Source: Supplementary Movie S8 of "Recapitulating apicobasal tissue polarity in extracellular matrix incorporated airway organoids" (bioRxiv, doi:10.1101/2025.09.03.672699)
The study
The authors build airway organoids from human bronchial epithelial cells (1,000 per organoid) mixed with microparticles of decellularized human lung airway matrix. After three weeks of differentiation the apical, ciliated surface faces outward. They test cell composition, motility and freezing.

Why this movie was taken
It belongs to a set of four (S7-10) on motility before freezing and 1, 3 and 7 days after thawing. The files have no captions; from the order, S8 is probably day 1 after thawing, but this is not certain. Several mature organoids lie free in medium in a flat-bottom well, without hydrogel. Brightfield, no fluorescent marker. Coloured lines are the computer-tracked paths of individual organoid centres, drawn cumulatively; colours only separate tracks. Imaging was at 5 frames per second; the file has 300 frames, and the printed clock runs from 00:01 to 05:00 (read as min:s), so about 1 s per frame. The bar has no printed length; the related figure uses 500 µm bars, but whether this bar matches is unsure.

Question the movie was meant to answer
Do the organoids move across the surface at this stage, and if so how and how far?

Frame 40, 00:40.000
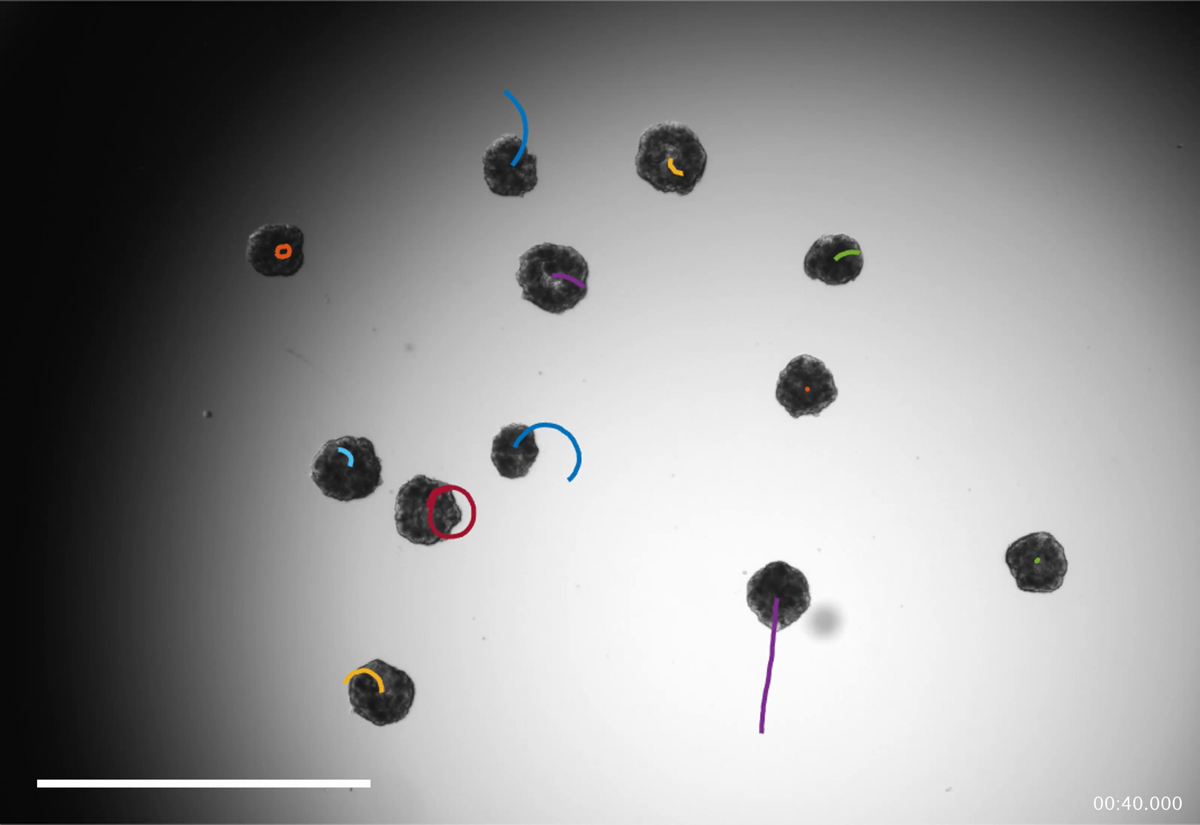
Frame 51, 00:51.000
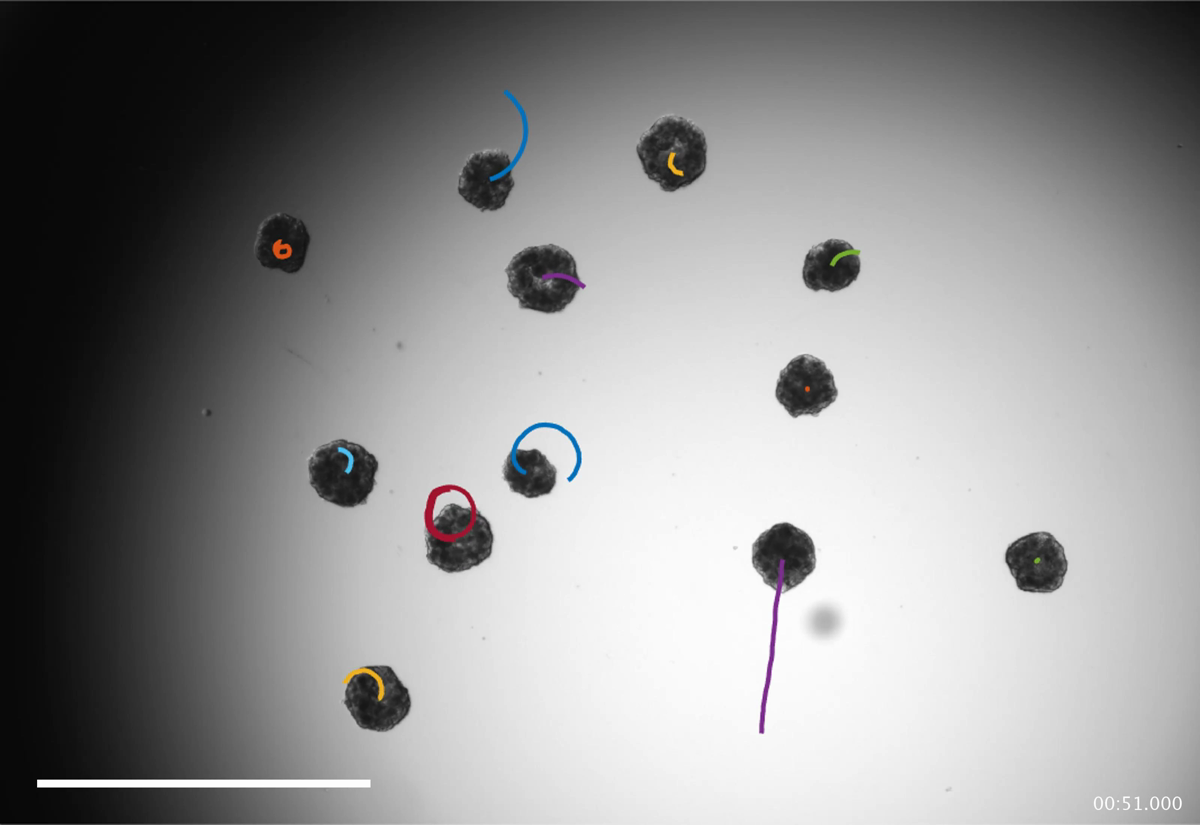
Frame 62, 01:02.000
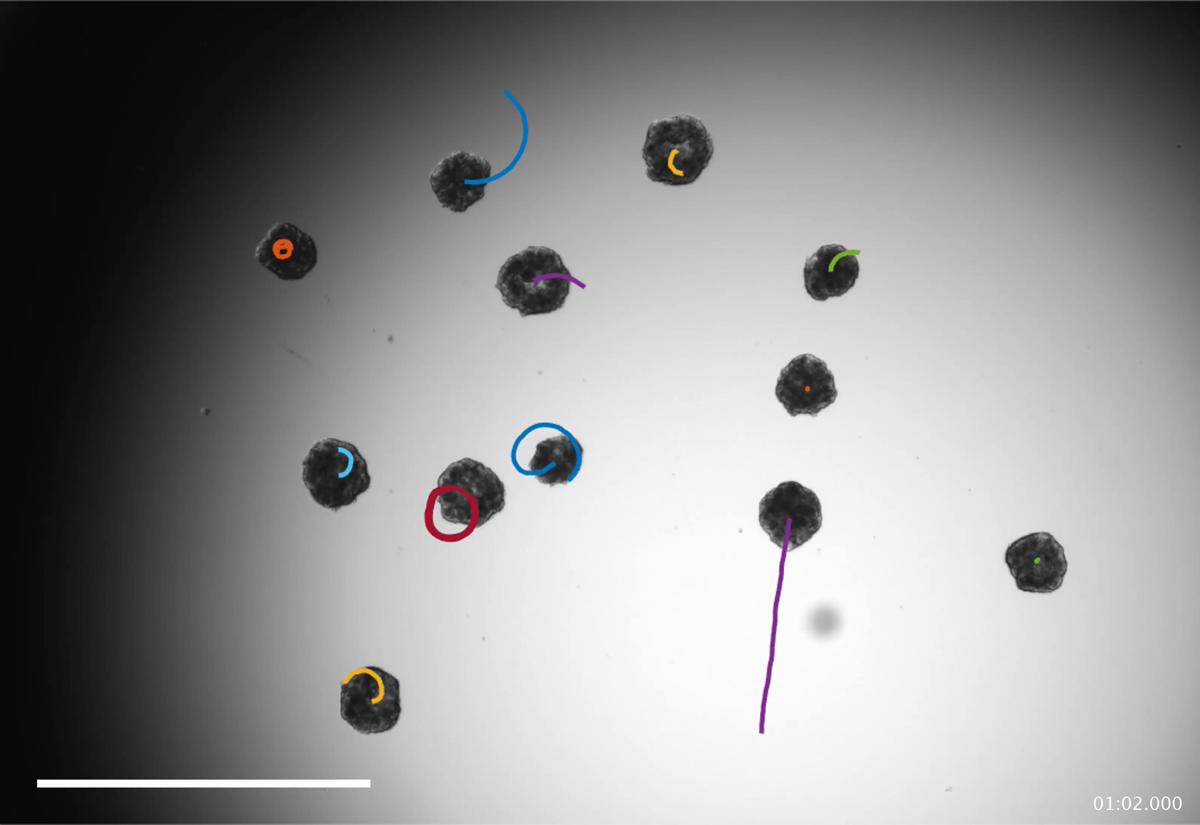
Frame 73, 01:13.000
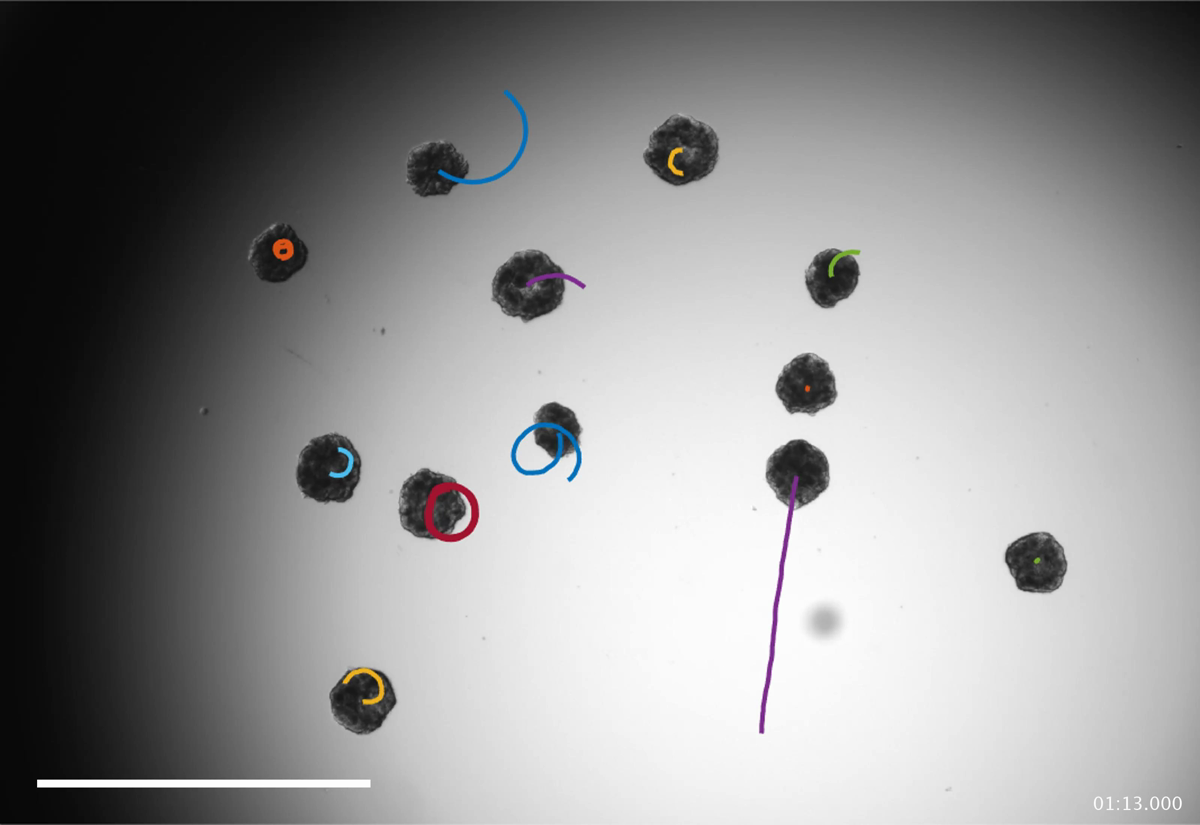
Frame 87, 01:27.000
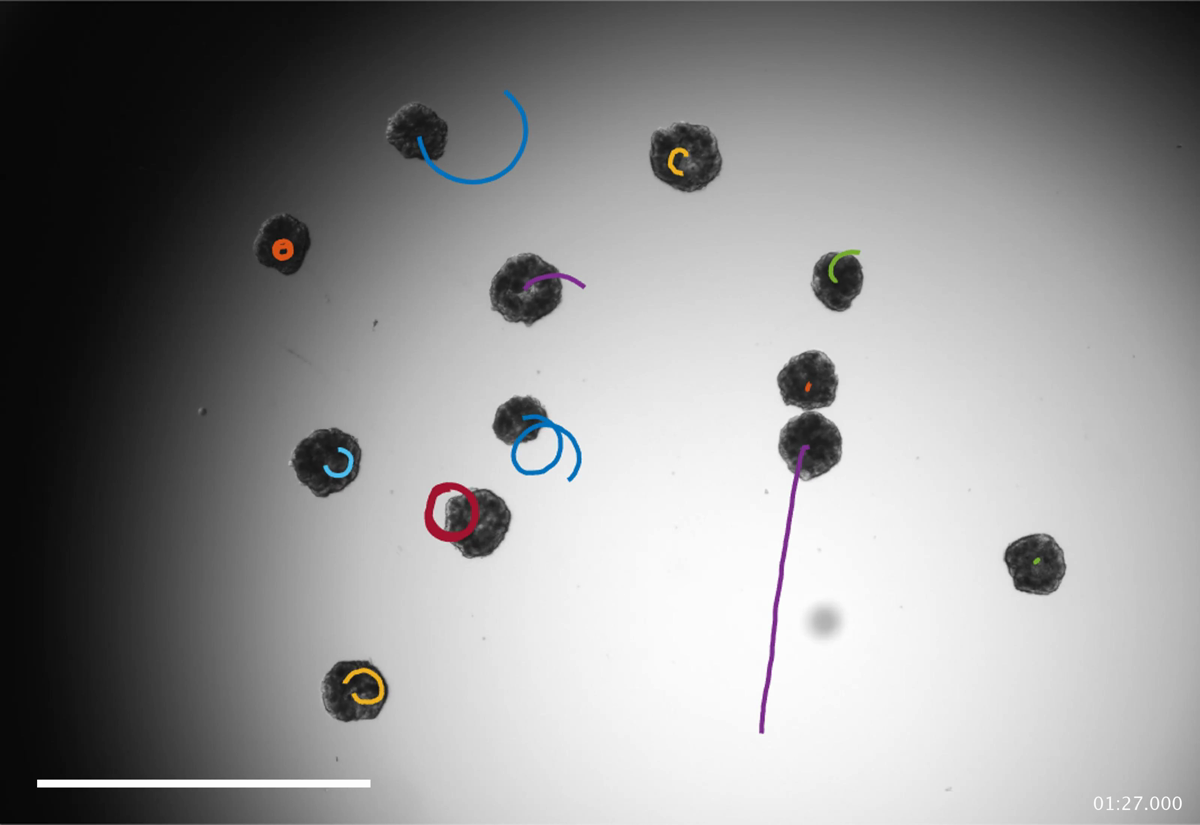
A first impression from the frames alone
A passive speck seems to be drawn forward behind the straight mover and stops when it is blocked. A small speck appears beside the organoid's flank around frame 40. It advances the same way at roughly half the organoid's pace and falls progressively behind. It becomes nearly still at about the time the organoid stalls against its neighbour (frames 87-103). If it is free, it is an unplanned flow tracer. Established hydrodynamics says cilia that push fluid backward along the flank should send nearby particles rearward, whereas forward entrainment fits a drag wake, inflow at the rear, or thrust made mainly on the underside against the floor. If it is not free, it may be towed on an invisible mucus strand, which would also matter for why organoids stick later. The speck is tiny in these sheets, so its identity from frame to frame is only moderately secure.

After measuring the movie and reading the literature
Gliding airway organoid carries loose debris forward
A cell-sized speck that comes off one gliding airway organoid is carried forward beside and then behind it, slows when the organoid is blocked, and is later left behind, most simply because the moving organoid drags the nearby water along, although a weak mucus strand has not been tested.

Not tested: no movie with cilia blocked by EHNA was opened, no bead or mucolytic control exists, speck heights are unknown and the supplementary PDF was not read. The stall response rests on one event.

The observation is real. A single speck can be followed from frame 38 to the end. It emerges from the organoid's silhouette at frames 35-37, so it is probably shed debris. It moves out beside the flank, swings in behind and is left there. Its relative speed falls from about 1 to 0.4 on the flank and is about 0.6 behind.

Between frames 76 and 83 the organoid brakes from 3.5 to 1.0 px per frame against its neighbour; the speck goes from 2.2 to 0.6 in the same frames. Two of two other fast organoids do not slow in that interval, so it is not a timing glitch. The speck is nearly still only by frame 100-110, and then does not follow as the organoid leaves. Of four specks near this organoid, two were carried forward and two did not move.

Viscous dragging is the best explanation (about 0.65). A towed sphere with no fitted parameter explains 88-89% of the speck's velocity and 97% of a fainter second tracer's; a neutral free swimmer predicts backward flank motion and fails before contact. Against it: after contact a scaled dipole fits as well, a wall version needs a 1.7-4 fold scale, sideways flow is too large, and the model fails after frame 110 unless the speck has stuck. During frames 76-93 the speck heads almost straight for the organoid, as a weak strand would also produce (about 0.20).

Repeats are few. In S9 two specks are carried forward and left behind, but drift was not subtracted, and one kept drifting down after its organoid turned upward. Across four other movies 7 of 22 moving tracks near fast organoids go clearly forward, 15 hardly respond and none goes clearly backward. One S7 speck outran its organoid, so ciliary pumping also acts.

The first reader's reading is partly supported: forward carriage and inflow behind are seen; underside thrust and towing by mucus remain open. Figs. 5 and 6 and the passages read report only organoid motion; Fig. 6I contains this movie. Particles sliding along a swimmer's sides and being left behind are known for Chlamydomonas (PMC4992151). What is left as new is an airway organoid and a natural braking event: a new case of a known kind.

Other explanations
(1) Weak, stretching mucus strand that lets go or slips near f100, ~0.20. For: the speck came off this organoid; during f76-93 it moves almost straight toward the organoid's centre (velocity (0.50,-0.43) with separation about (44,-46) at f88); S7 track 40 looks towed. Against: separation rises steadily 58 to 66 px; the slowing keeps a constant ratio; it does not follow when the organoid leaves; the second tracer behaves alike. Not excluded. (2) Ciliary pumping independent of body motion, ~0.10. For: S7 track 46 outruns its organoid at 1.8x; the speck may exceed body speed for 1-2 frames at emergence, where localisation is poor. Against: a blocked organoid should go on pumping, yet the speck slows at once. (3) Bulk drift, ~0.05 as main cause in S8: slower and the speck ended still; it may inflate the S9 cases, where distant specks also drift downward. (4) Several particles, stage motion, dropped frames: rejected. (5) Sinking: a likely reason for the final stop, not for the drop at f78-83.

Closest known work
Nearest opened: PMC4992151 (passages read): Chlamydomonas entrains micron-sized particles that slide down the sides almost co-moving and are then left behind. Same: forward carriage along the flank, then leaving behind. Left as new: a multicellular ciliated human airway organoid on a floor, and a natural braking event. PMC12467051 AggreBots (opened by keyword): the only hit shown was in the reference list. Not opened, search abstract only: PMC10811512 Anthrobots, PMC5070036 Volvox squirmer and PMC10300678 squirmers near walls, PMC5510807 beads over nasal cilia.

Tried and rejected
Detection against a global median failed on the drawn line. First segmentation merged with the neighbour at f80 and gave a false speed spike; redone by watershed. A dip at f70 in a check is a smoothing edge effect. A check returned nothing; a check is swamped by corner artefacts (only time-base lines and track 15 used). In a check the organoid match is wrong for most of S1 track 19 and for S9 track 7 after f31; neither is used there. Most near-zero tracks in a check may be stuck or merely unaffected; this was not separated. Positions at f33-37 are contaminated by the organoid edge. Neutral source-dipole flow rejected for f38-79 and for the second tracer only.

